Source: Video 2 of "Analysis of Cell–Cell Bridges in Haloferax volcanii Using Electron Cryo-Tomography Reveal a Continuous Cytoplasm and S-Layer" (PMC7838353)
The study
Haloarchaea are thought to exchange DNA by a fusion-based mating mechanism, and older electron micrographs suggested that mating cells may pass through a connected intermediate state. The authors use electron cryo-tomography of frozen whole cells and light microscopy of living cells to study this.

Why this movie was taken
It is the live-cell part of the work. H. volcanii strain H26 was stained once, before imaging, with Alexa Fluor 488 NHS Ester, washed, and placed on a 0.3% agarose pad with growth medium. The dye binds proteins, including the S-layer protein that coats the cell, but also several others. Left: phase contrast. Right: Alexa Fluor 488 fluorescence (green) of the same field. One image every 30 min; the printed clock runs from 00:00 to 07:30 h (16 frames). Scale bar 4 µm.

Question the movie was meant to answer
How do the shape, the surface staining and the spatial relationship of neighbouring living cells change over time, and does any physical connection arise between separate cells?

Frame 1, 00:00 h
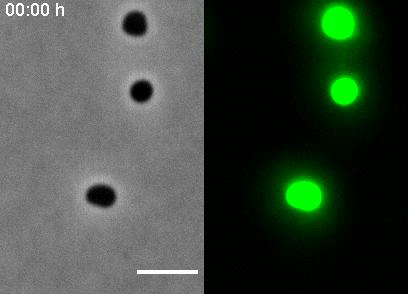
Three *Haloferax volcanii* cells sit apart on the agarose pad, each a single compartment whose membrane is covered by a lattice of S-layer glycoprotein instead of a rigid wall. That flexible coat lets this species take on rods, discs and irregular shapes. It is also the barrier two cells would have to breach to join: in mating, known from genetic work, cells are thought to fuse and mix DNA, and older micrographs suggested that they are first linked by bridges.

The NHS ester bound protein amines covalently in a single pulse, so the label is a fixed stock. Growth and division should dilute it, and protein made later will be dark, so a new unlabelled surface or bridge could be missed in fluorescence and needs phase contrast to be seen.

At the start, two cells are nearly round, about 1.5 µm across, and the third is slightly elongated, about 2 µm long, perhaps because it is growing toward division. All are phase-dark, so they appear intact. Labelling is heavy, and the saturated signal fills each outline, hiding whether dye lies only at the surface. The nearest pair is separated by roughly 3 µm, with no visible connection; the faint glow between them is probably out-of-focus light.

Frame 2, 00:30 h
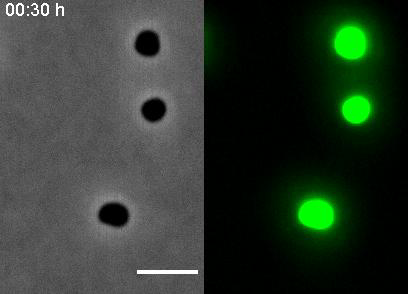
The three cells have not yet grown, changed shape or made contact to any measurable degree. All of them shifted together by about 1.5 µm in the same direction, so the pad or stage drifted and the cells did not swim. Their spacing is essentially preserved: the nearest pair still has a gap of nearly 3 µm, and phase contrast shows nothing crossing it.

The middle cell may be slightly wider and the elongated cell slightly fuller, but these differences are too close to the measurement error to count as growth. *H. volcanii* typically needs a few hours to double even in good medium, so half an hour would add only a few percent to a cell's diameter. The cells may also still be adjusting after staining and washing. Any early dilution of the label would be hidden by the saturated signal.

The drift has brought the glow of another labelled source, probably a fourth cell, to the edge of the field, so these three may have more neighbours nearby.

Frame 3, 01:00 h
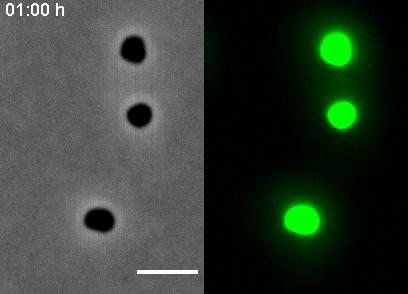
The upper cell is probably beginning to reshape: its outline was nearly circular and now has a flatter side and blunt corners in both phase contrast and fluorescence. It is at most about 0.1 µm longer, so this looks more like a local change in curvature than clear growth, and it needs to persist to count as an event. A cell whose only wall is a flexible S-layer can do this if it adds membrane and S-layer unevenly, or if its cytoskeleton pushes or holds one side. In other work, the tubulin-like CetZ proteins help shape *H. volcanii*, but nothing here identifies the cause. The middle cell is only marginally more angular, and the elongated cell keeps its size and shape with no constriction.

All three shifted together by about 1 µm, again drift, and the upper pair remains about 2.6 µm apart with no visible link. The label is still saturated, so dilution cannot be judged.

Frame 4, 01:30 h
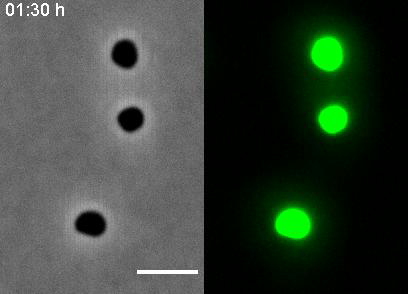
The three cells are probably starting to enlarge slowly, without dividing or reaching toward each other. Each phase-dark body is about 0.03–0.1 µm larger than half an hour ago, most clearly the upper cell along its longer axis. Each step is near the measurement limit and a slight focus change could mimic it, but the direction is the same in all three and the size suits the few percent of growth expected in this time.

The upper cell keeps a flattened side but has lost some of its corners, becoming more egg-shaped. Its asymmetry has therefore persisted, while the exact contour still shifts, as a flexible S-layer coat allows. The lower cell remains elongated, straighter along one flank, with no constriction.

The upper pair keeps its centre-to-centre distance, with a gap of about 2.5 µm and no link visible in phase contrast. The shared shift of about 0.7 µm is again drift, and saturation still hides any dilution of the label.

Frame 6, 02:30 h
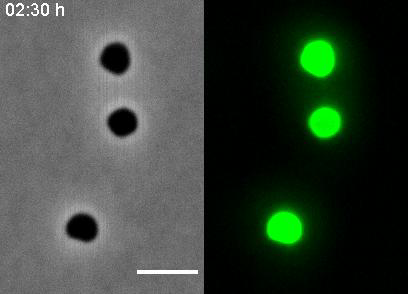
All three cells are now clearly enlarging. Since the last note the upper and middle cells have each widened by roughly 0.2–0.3 µm, and their projected areas have grown by about a quarter to a third. The gain builds over both half-hours, so focus flicker is unlikely. Adding membrane, S-layer and cytoplasm would do this, but cells flattening into discs, a common form of this species, could contribute; a top view cannot separate the two.

The lower cell gains mostly in width and becomes rounder, with no constriction, which weakens my suggestion that its elongation was a step toward division. The upper cell now has a blunt taper roughly toward its neighbour, but the gap, about 2.1 µm, has narrowed mainly because both cells grew, and phase contrast shows no link.

The middle cell's interior is faintly dimmer than its rim, perhaps because its fixed label is being diluted or bleached below saturation, with much of it at the surface.

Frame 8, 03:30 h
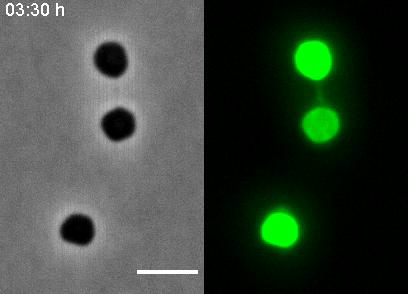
The upper and middle cells have probably become linked by a thin, protein-containing thread. A barely detectable labelled line spans their gap at 03:00 h, and by 03:30 h it is roughly one and a half times as strong and flares where it meets the middle cell. Their centre-to-centre distance has not changed, so the cells were not pulled together. The thread carries dye, so at least part of it comes from old protein, perhaps envelope drawn out from a cell. In phase contrast there is at most a faint dark trace in the same place.

A line as bright as the one at 03:00 h would already have stood out through the earlier glow, so since 02:30 h the thread has probably formed or gained labelled material, although a move into focus is possible and a much fainter tether could have come before it. A labelled archaellum or pilus could look similar. Nothing shows that the two cytoplasms are joined.

All three cells keep enlarging, by roughly 20–35% in area. The middle cell's label is now plainly below saturation. Its dimming began before the thread appeared, favouring dilution, thinning or bleaching over transfer to its neighbour.

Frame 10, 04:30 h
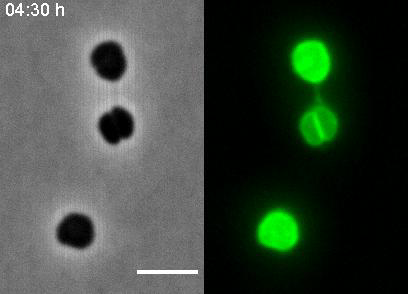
The middle cell is dividing. Its envelope first folds in from one side, beside the thread's foot, where a notch and a short labelled wedge appear at 04:00 h. By 04:30 h a labelled partition crosses the whole cell, with notches at both ends. The upper cell seems to be starting the same way: at 04:30 h one flank is dented and a brighter wedge of label reaches inward from it. In other work, FtsZ1 and FtsZ2 organise division in *H. volcanii*, with FtsZ2 acting more in constriction [PMC8406309]; here neither protein is marked.

The partition carries old, labelled protein, so existing envelope was probably drawn inward along with new, dark material, since new S-layer glycoprotein is known to be targeted to midcell [PMC7157517]. Two envelopes seen edge-on would explain its brightness. Whether the daughters' cytoplasms are already sealed apart is unresolved.

The thread brightens until 04:00 h and now also shows as a faint dark line in phase contrast, making stray glow unlikely. It meets one daughter near the notch. The linked cells' centres have not moved closer; growth narrows their gap to about 1.8 µm. The upper cell tapers toward the thread. The upper and lower cells also fall below saturation, which fits label dilution or bleaching in all three cells.

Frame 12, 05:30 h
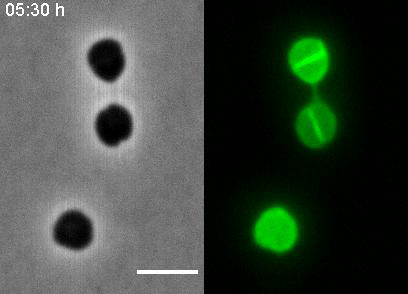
The upper cell is now divided by a partition too. The wedge seen at 04:30 h becomes a labelled line across the whole cell at 05:00 h, when phase contrast shows a shallow dent at each end and a paler line between them. By 05:30 h the partition is sharper, as the surrounding label fades, and the dents are shallower. Old envelope was probably drawn inward as a narrow fold, with new material added unseen.

The middle cell's daughters behave in the same way: they stay together, keep growing and have filled about half the depth of the notches seen at 04:30 h, most visibly leaving one at the end away from the thread. Both partitions persist, so the daughters are probably rounding out against each other, not undoing division. The lower cell has reached a similar size and is now below saturation, yet has no visible partition.

The thread persists through both divisions, joining the tapered tip of one upper daughter to one middle daughter. It keeps its brightness while both cells fade, so labelled material is probably still being added to it or the thread is widening. Centre spacing is unchanged; growth and tapering narrow the gap to about 1.5 µm. The upper cell stays brighter, so labelled protein has not equalised, but a largely surface-bound label cannot tell us whether cytoplasm is shared.

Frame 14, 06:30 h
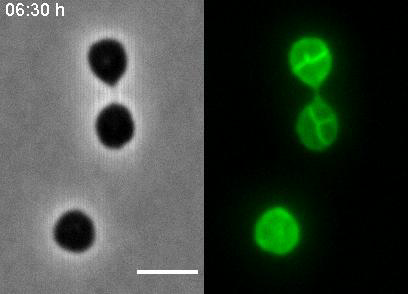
One of the middle cell's daughters, the one carrying the thread, is dividing again. Its shared partition bends slightly at 06:00 h, and by 06:30 h a second labelled partition meets it there in a Y, about two hours after the first division. Its sister remains undivided, so the daughters are out of step. In the upper cell, the daughter away from the thread now has a short labelled spur rising from a kinked partition, probably an early one-sided infolding, though it is seen only once.

The thread now joins two cones. The upper daughter's tip has become pointed and phase-dark, so cell body extends into it, and the middle cell's labelled envelope tapers to meet it. This favours an envelope-derived bridge over an archaellum or pilus. Tension or bridge widening could shape the cones. The gap is about 1.2 µm while cell spacing barely changes; cytoplasmic continuity remains untested.

The lower cell keeps fading and shows a brighter rim, with no definite partition.

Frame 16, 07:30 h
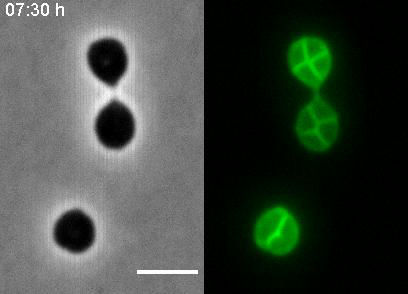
All three lineages are dividing, and the bridge has survived a second round in both linked cells. In the upper cell, the spur I flagged was a real infolding: by 07:00 h it crosses its daughter, while in the thread-bearing daughter a fold has come in mainly from the outer flank and reaches the first partition by 07:30 h, giving four compartments. In the middle cell's lagging sister, a stub grows from the shared partition at 07:00 h and by 07:30 h crosses most of the cell but fades before the outer edge, so its fourth compartment may not be closed. Folds can therefore start from the shared partition as well as from the free surface. The unlinked lower cell gains its first partition at 07:00 h, with a shallow dent at each end, so division does not require a bridge. Its label had been below saturation for two hours without a partition, so it divided late and was not simply masked; cell-to-cell variation could explain this.

The new septa miss the cone tips, so one compartment on each side appears to inherit the bridge. The middle cone is now phase-dark too, leaving a gap of about 1 µm at nearly constant centre spacing. Cell body is probably extending into the bridge from both sides. Because it arose between separated cells, it is not a division remnant formed during the movie. It resembles the proposed mating intermediate, but neither fusion nor cytoplasmic exchange is shown.

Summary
Three *H. volcanii* cells, each with a flexible S-layer as its only wall, grew and divided, and two of them became linked, while carrying a fixed, once-applied stock of labelled protein. They began separate, compact and saturated with dye (00:00 h), and were clearly enlarging by 02:30 h. The fading label exposed brighter envelopes and partitions. Growth alone would dilute the label but keep its total; the middle cell's total fell by about 30% between 03:00 and 07:30 h, so bleaching or loss adds to dilution.

A thin labelled thread appeared between the upper and middle cells at 03:00 h and strengthened until 04:00 h. The middle cell folded inward at 04:00 h and was crossed by a partition at 04:30 h. The upper cell showed a one-sided wedge at 04:30 h and a full partition at 05:00 h. A second round, from about 06:30 h, left four compartments in the upper cell and three, with a fourth nearly partitioned off, in the middle cell by 07:30 h. The unlinked cell showed its first partition at 07:00 h.

Meanwhile both linked cells drew out into facing cones. Their gap fell from about 3 to 1 µm at nearly constant centre spacing, so growth and tapering narrowed it.

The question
The movie answers it partly. It shows a physical connection becoming visible between two initially separate cells: no clear thread is seen at 00:00–02:30 h, one spans the gap at 03:30 h, and it persists at 05:30 and 07:30 h. The cells enlarge and taper toward it without their centres coming together, while their staining fades and resolves into envelopes and septa. The thread holds its brightness as the cells fade, and it becomes visible in phase contrast. The cones favour an envelope-derived bridge over an archaellum or pilus. This agrees with tomography, in which bridges between mating cells are enclosed by a continuous S-layer [PMC8640222]; the study's own tomogram shows a tube about 0.1 µm wide, too fine for its layers to be resolved here.

How the bridge began is unclear: a line as bright as at 03:00 h would have been seen earlier, but a much fainter tether, or one out of focus, could have been missed. Cytoplasmic continuity, DNA transfer and fusion are not shown in these living cells, and only one linked pair is seen.

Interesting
1. The middle cell, smallest at first, gained the most projected area (roughly 3.5-fold, against about 2.5-fold in the lower cell), faded first and divided first, although all three were similar in size at 03:30 h. The lower cell, as large as its neighbours and below saturation from 05:00 h, showed no partition until 07:00 h. Division may follow growth rate more than absolute size. Low confidence, with three cells and possible flattening; test with many lineages, 3D volume and tagged FtsZ1.

2. Successive septa met as a cross or Y while compartments stayed together, and septa carried old protein although new S-layer glycoprotein is known to be targeted to midcell [PMC7157517]. The notches of the first divisions later filled in. Some second-round folds started from the shared partition. Envelope may be folded inward, with daughter separation delayed, perhaps by the pad. The pattern is clear, the mechanism uncertain; test with a second-colour pulse for new S-layer, photobleaching of single compartments, and liquid culture.

3. Cell body extended into the bridge as facing cones while the cells kept dividing, and one compartment on each side appears to keep the connection. The bridge might widen toward fusion, or tension might shape it. Moderate confidence in the cones, low in their outcome; test with longer imaging, different cytoplasmic fluorescent proteins in each partner, and laser cutting.

